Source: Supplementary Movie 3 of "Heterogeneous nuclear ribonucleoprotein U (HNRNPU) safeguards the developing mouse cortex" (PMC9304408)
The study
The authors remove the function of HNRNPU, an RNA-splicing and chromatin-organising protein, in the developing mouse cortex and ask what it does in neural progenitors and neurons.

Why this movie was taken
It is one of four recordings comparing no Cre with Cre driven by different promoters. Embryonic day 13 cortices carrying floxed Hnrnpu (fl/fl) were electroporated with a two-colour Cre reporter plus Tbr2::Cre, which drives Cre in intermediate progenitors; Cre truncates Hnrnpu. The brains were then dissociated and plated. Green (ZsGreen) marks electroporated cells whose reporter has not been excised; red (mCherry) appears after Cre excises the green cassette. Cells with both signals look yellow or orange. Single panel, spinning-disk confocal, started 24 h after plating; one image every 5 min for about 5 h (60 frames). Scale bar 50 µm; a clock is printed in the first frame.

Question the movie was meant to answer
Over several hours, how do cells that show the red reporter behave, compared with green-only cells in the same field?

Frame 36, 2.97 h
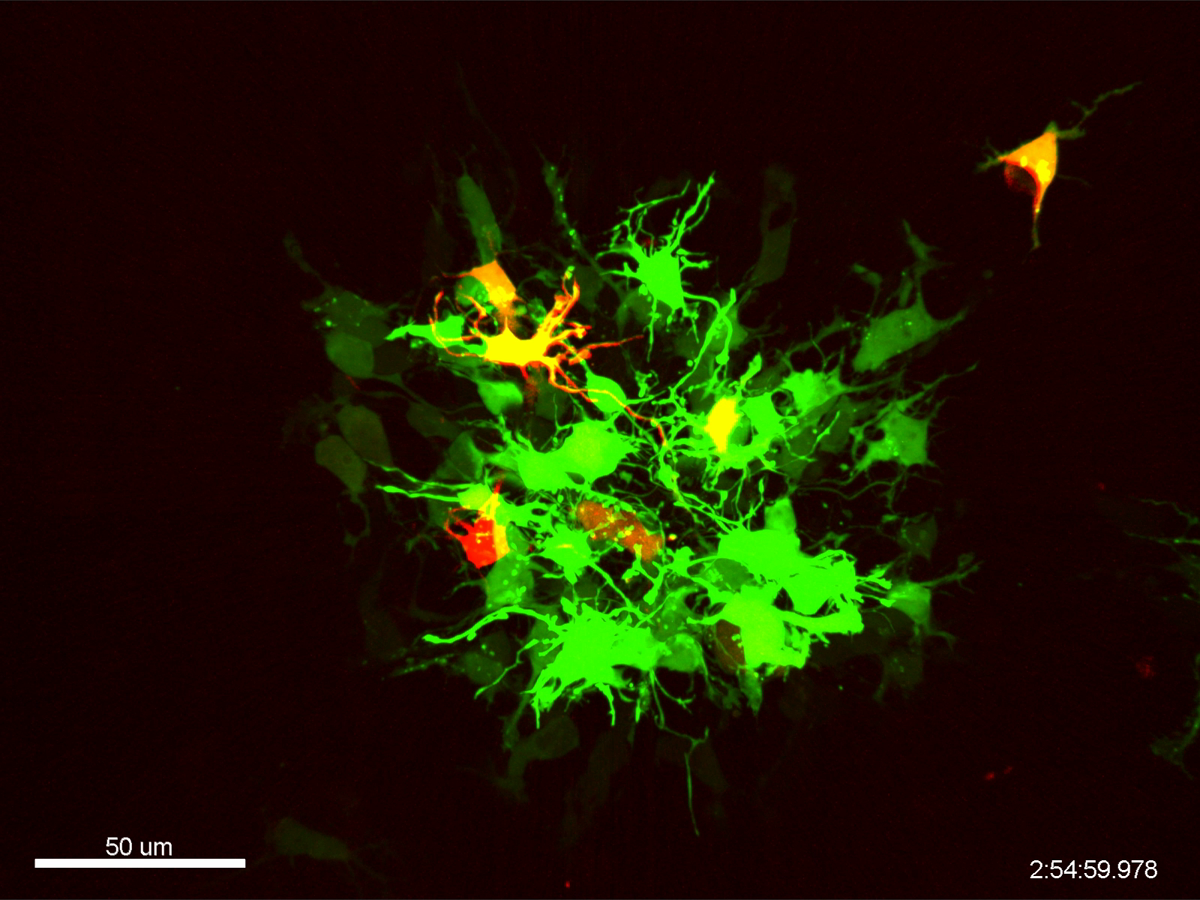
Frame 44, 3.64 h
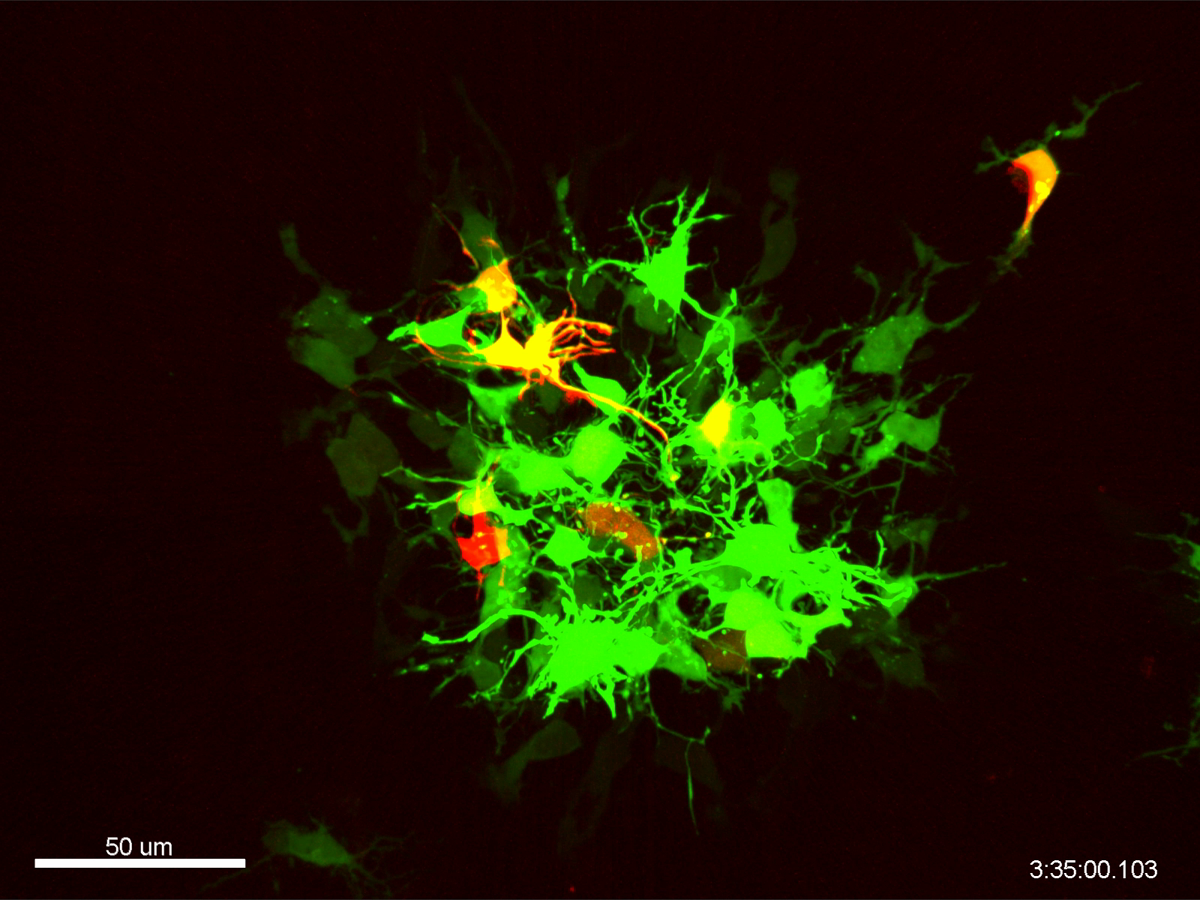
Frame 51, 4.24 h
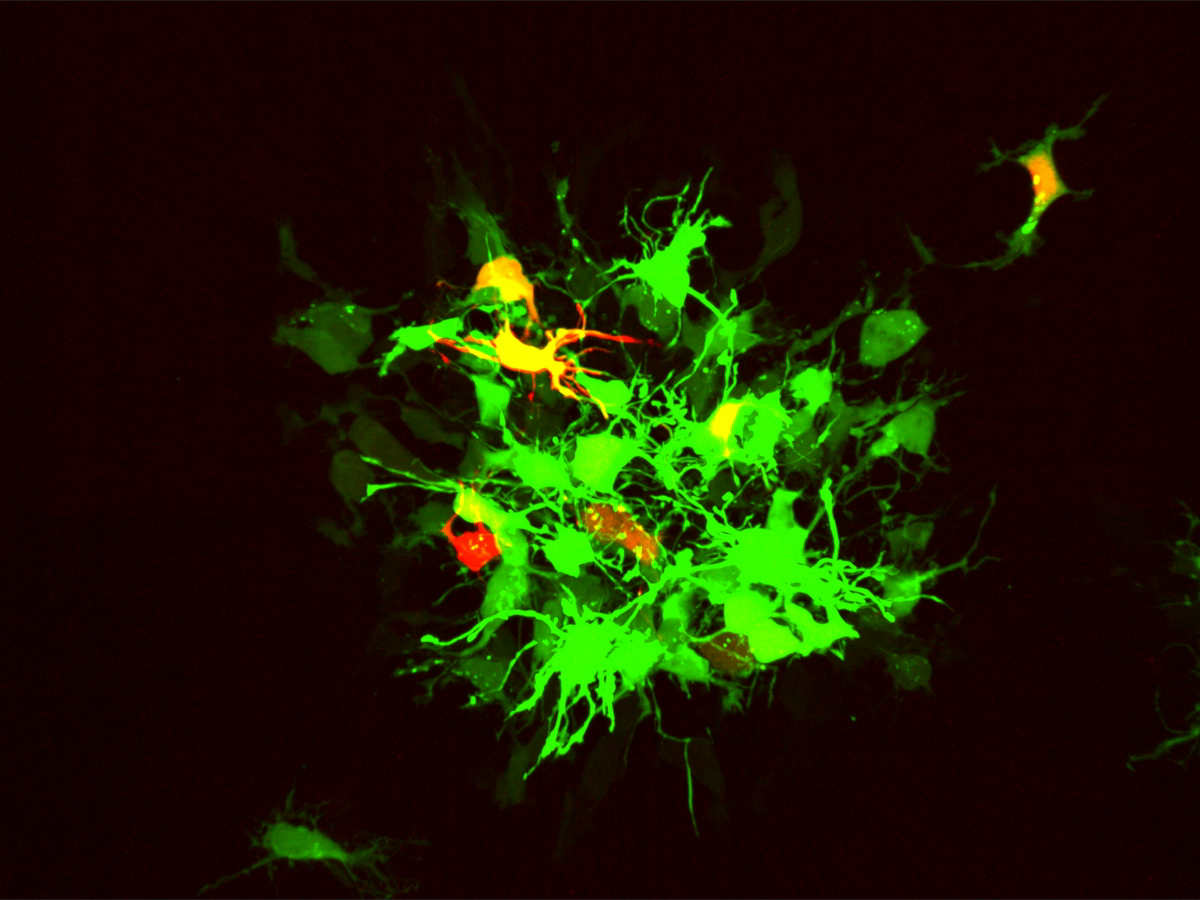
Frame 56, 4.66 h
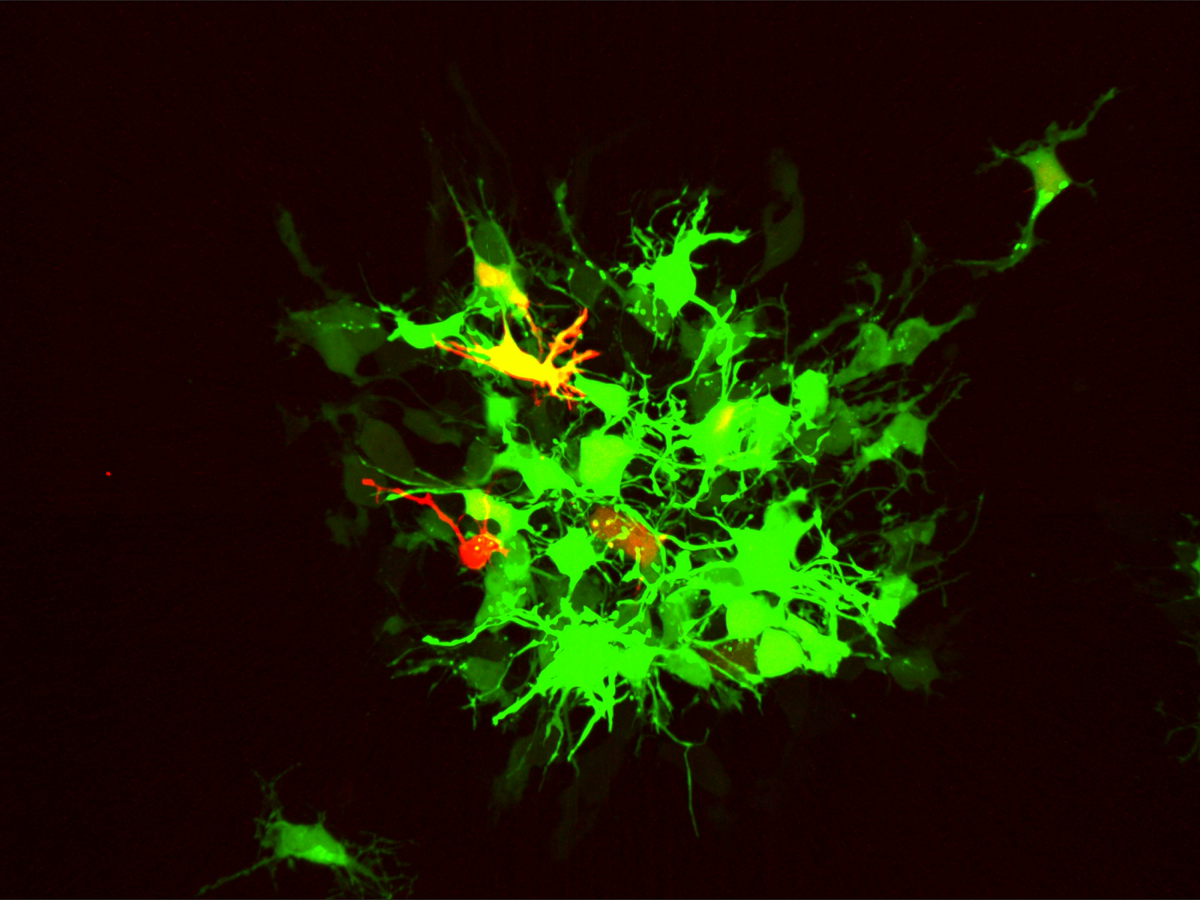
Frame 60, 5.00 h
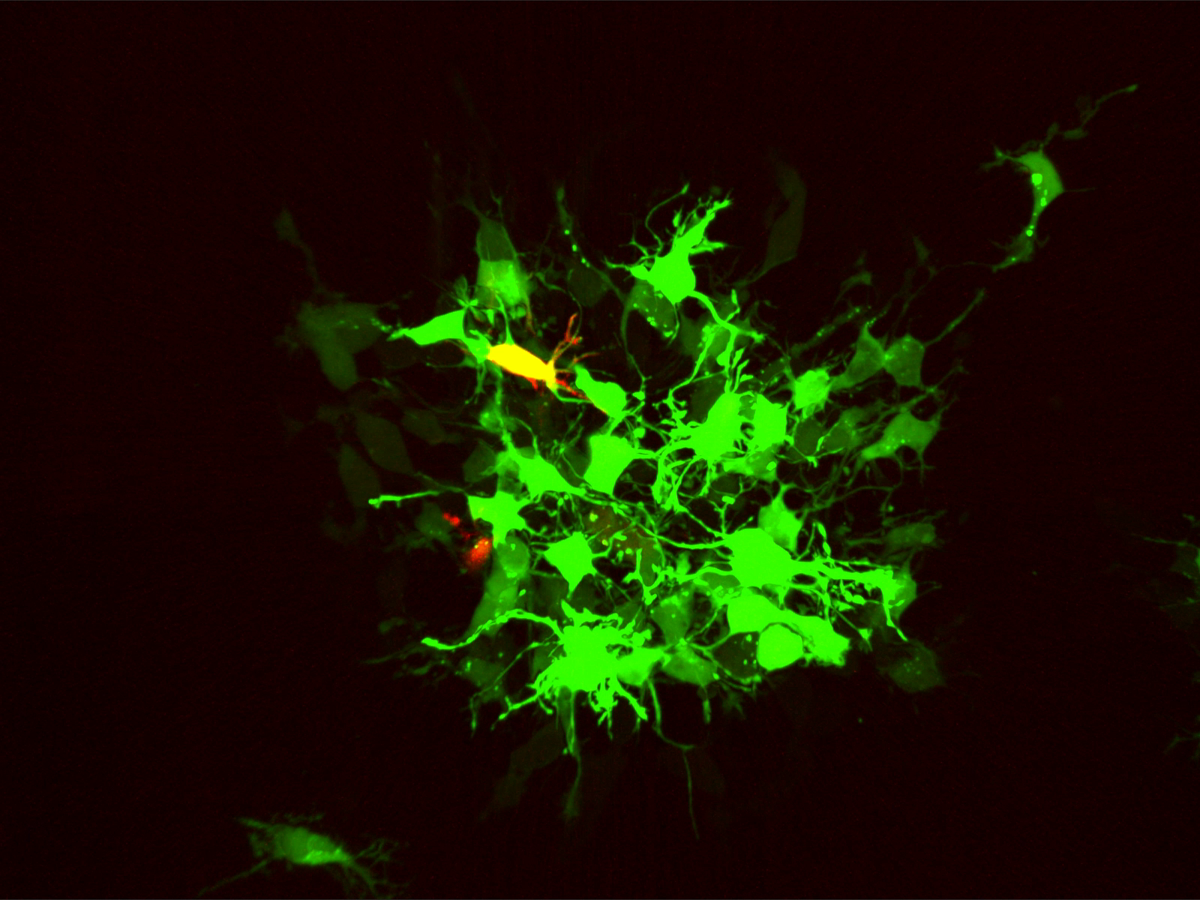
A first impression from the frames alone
MCherry is lost cell by cell, in an order that does not follow starting brightness. Seen: the strongly mCherry-positive isolated cell and the bright compact double-positive cell lose visible mCherry by about 4.66-4.83 h. The much dimmer granular central cell is still detectable at 4.83 h, and the bright neuron keeps mCherry to the end. Uniform bleaching with a fixed display threshold should remove the dimmest cells first, so the earlier note's bleaching explanation is incomplete. ZsGreen outlines persist, which argues against cell rupture. Inference: the red optical path may be losing focus or illumination unevenly, because cells toward the isolated-cell side tend to go first, or individual cells may differ in mCherry turnover or pH. Because this decides whether Cre-active cells are really disappearing, it matters for the study's question.

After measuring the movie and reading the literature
Red marker fades late, probably from focus drift
Near the end of this recording the red marker fades in all six red cells while their green images remain, probably because the red image stack slid off its depth range rather than because the cells died, although the decisive three-dimensional data are not available.

What could not be tested comes first. The movie is a projection, so depth was not measured, and there are no beads or raw stacks. One available test went against the simplest focus explanation: the two red specks outside the aggregate do not blur as they fade.

The observation holds. All six red cells lose red, to between 1 and 45% of their starting signal by frame 60, while keeping 68-135% of their green. Isolated, compact and upper-neighbour cells go before the granular, edge and bright-neuron cells. That this order ignores brightness rests on one dim cell, the granular one, which outlasts three brighter cells; the five others saturate the display. The fading also starts earlier than stated, since both specks decline from the first frame.

I favour axial drift, with red and green covering different depths, at about 65%. The isolated cell's red blurs while its green stays sharp, more than a simulated fade can explain. This is clear in one of six cells, marginal in two and numerically ambiguous in the upper neighbour, which nevertheless looks blurred beside the touching, sharp neuron. The neuron loses processes on both sides and is reduced to a core, as an optical section would be. Cells also behave differently in the same frames, which a global loss of red light would not produce.

Several results do not fit neatly. The granular cell dims without blurring. The isolated cell's red shrinks as well as blurs, and the blur fit worsens. The specks may simply bleach. Onset follows position across the field as well as it follows distance from the centre, so tilt or uneven light may contribute. In the last four frames green falls too, rather uniformly. A mixture is possible.

Steady bleaching alone does not explain a granular cell that is undiminished for 54 frames and then collapses. General cell death does not explain six cells with persistent green. Turnover or pH as a cause is not supported, but has no direct test here.

No other movie shows the effect: total red rises in three of three, and nine of ten stationary red objects end at 90% or more of their starting peak, the tenth brightening.

The consequence for the paper is modest. Fig. 2I comes from the affected end of this movie and its arrowheads mark the shrunken neuron and faded edge cell. The passages read mention no drift. Fig. 2M marks Tbr2::Cre as not significant. Late disappearance of red in this movie should not by itself be counted as death; Movie 2 and the slice experiment are separate evidence. Drift and channel offsets are well known.

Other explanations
- Uneven illumination or tilt across the field, about 12%. For: correlation with x. Against: touching neighbour and neuron differ; the isolated cell blurs. Sample tilt would combine with drift.
- Photobleaching as main cause in cells, about 10%. For: 2 of 2 specks fade smoothly from frame 1 without blurring. Against: the granular cell does not decline for 54 frames, then loses three quarters of its peak in about 5; the isolated cell blurs. Persistence of red objects in other movies is weak evidence because exposures are unknown.
- Global failure of red light or detection, about 8%, likelier as an addition in frames 57-60. For: granular cell dims without blur and green falls too. Against: frames 50-55, when cells differ.
- Cell-specific mCherry turnover or pH, about 3%. For: the granular cell's unblurred dimming. Against: isolated-cell blur, neuron sectioning, specks fading. No direct test possible.
- Death or rupture, about 2%. Against: 6 of 6 cells keep 68-135% of green; the isolated cell's outline still changes by 30-52% per frame late against 37-41% at frames 30-40 (1 cell measured). Outline change in this measure includes noise and is not proof of health.

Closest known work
Nearest opened: PMC10022679 Fast4DReg, which says drift is rarely entirely eliminated and describes part of a dataset leaving the imaging volume. Same kind of fault; it does not treat channel-by-channel loss. Nothing new in principle remains; what is left is that this movie and Fig. 2I are affected.

- PMC9304408 (source, opened): same movie, read as death.
- PMC7318612 (opened): axial displacement alone alters fluorescence, structures lost at the edge of the volume; two-photon imaging of synapses.
- PMC8703134 (opened): axial chromatic shifts between excitation wavelengths; cleared tissue.
- PMC5943362 (abstract only): focus control.
- PMC10581386 (abstract only): HNRNPU hindbrain models.

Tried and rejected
- Misplaced regions in a check: numbers for specks, compact, neighbour, granular, edge and neuron discarded, redone in a check.
- Display or splice change at frame 46: rejected.
- Blur of the specks: tested, not found, 0 of 2.
- Edge-steepness fall taken alone as blur: narrowed after the simulation showed that leaving saturation lowers it by about 30%.
- Green loss by radius or brightness: nearly uniform, inconclusive.
- Distance from centre as proxy for height: not significant.
- Fixed green core of the isolated cell in a check: wrong coordinates, ignored.

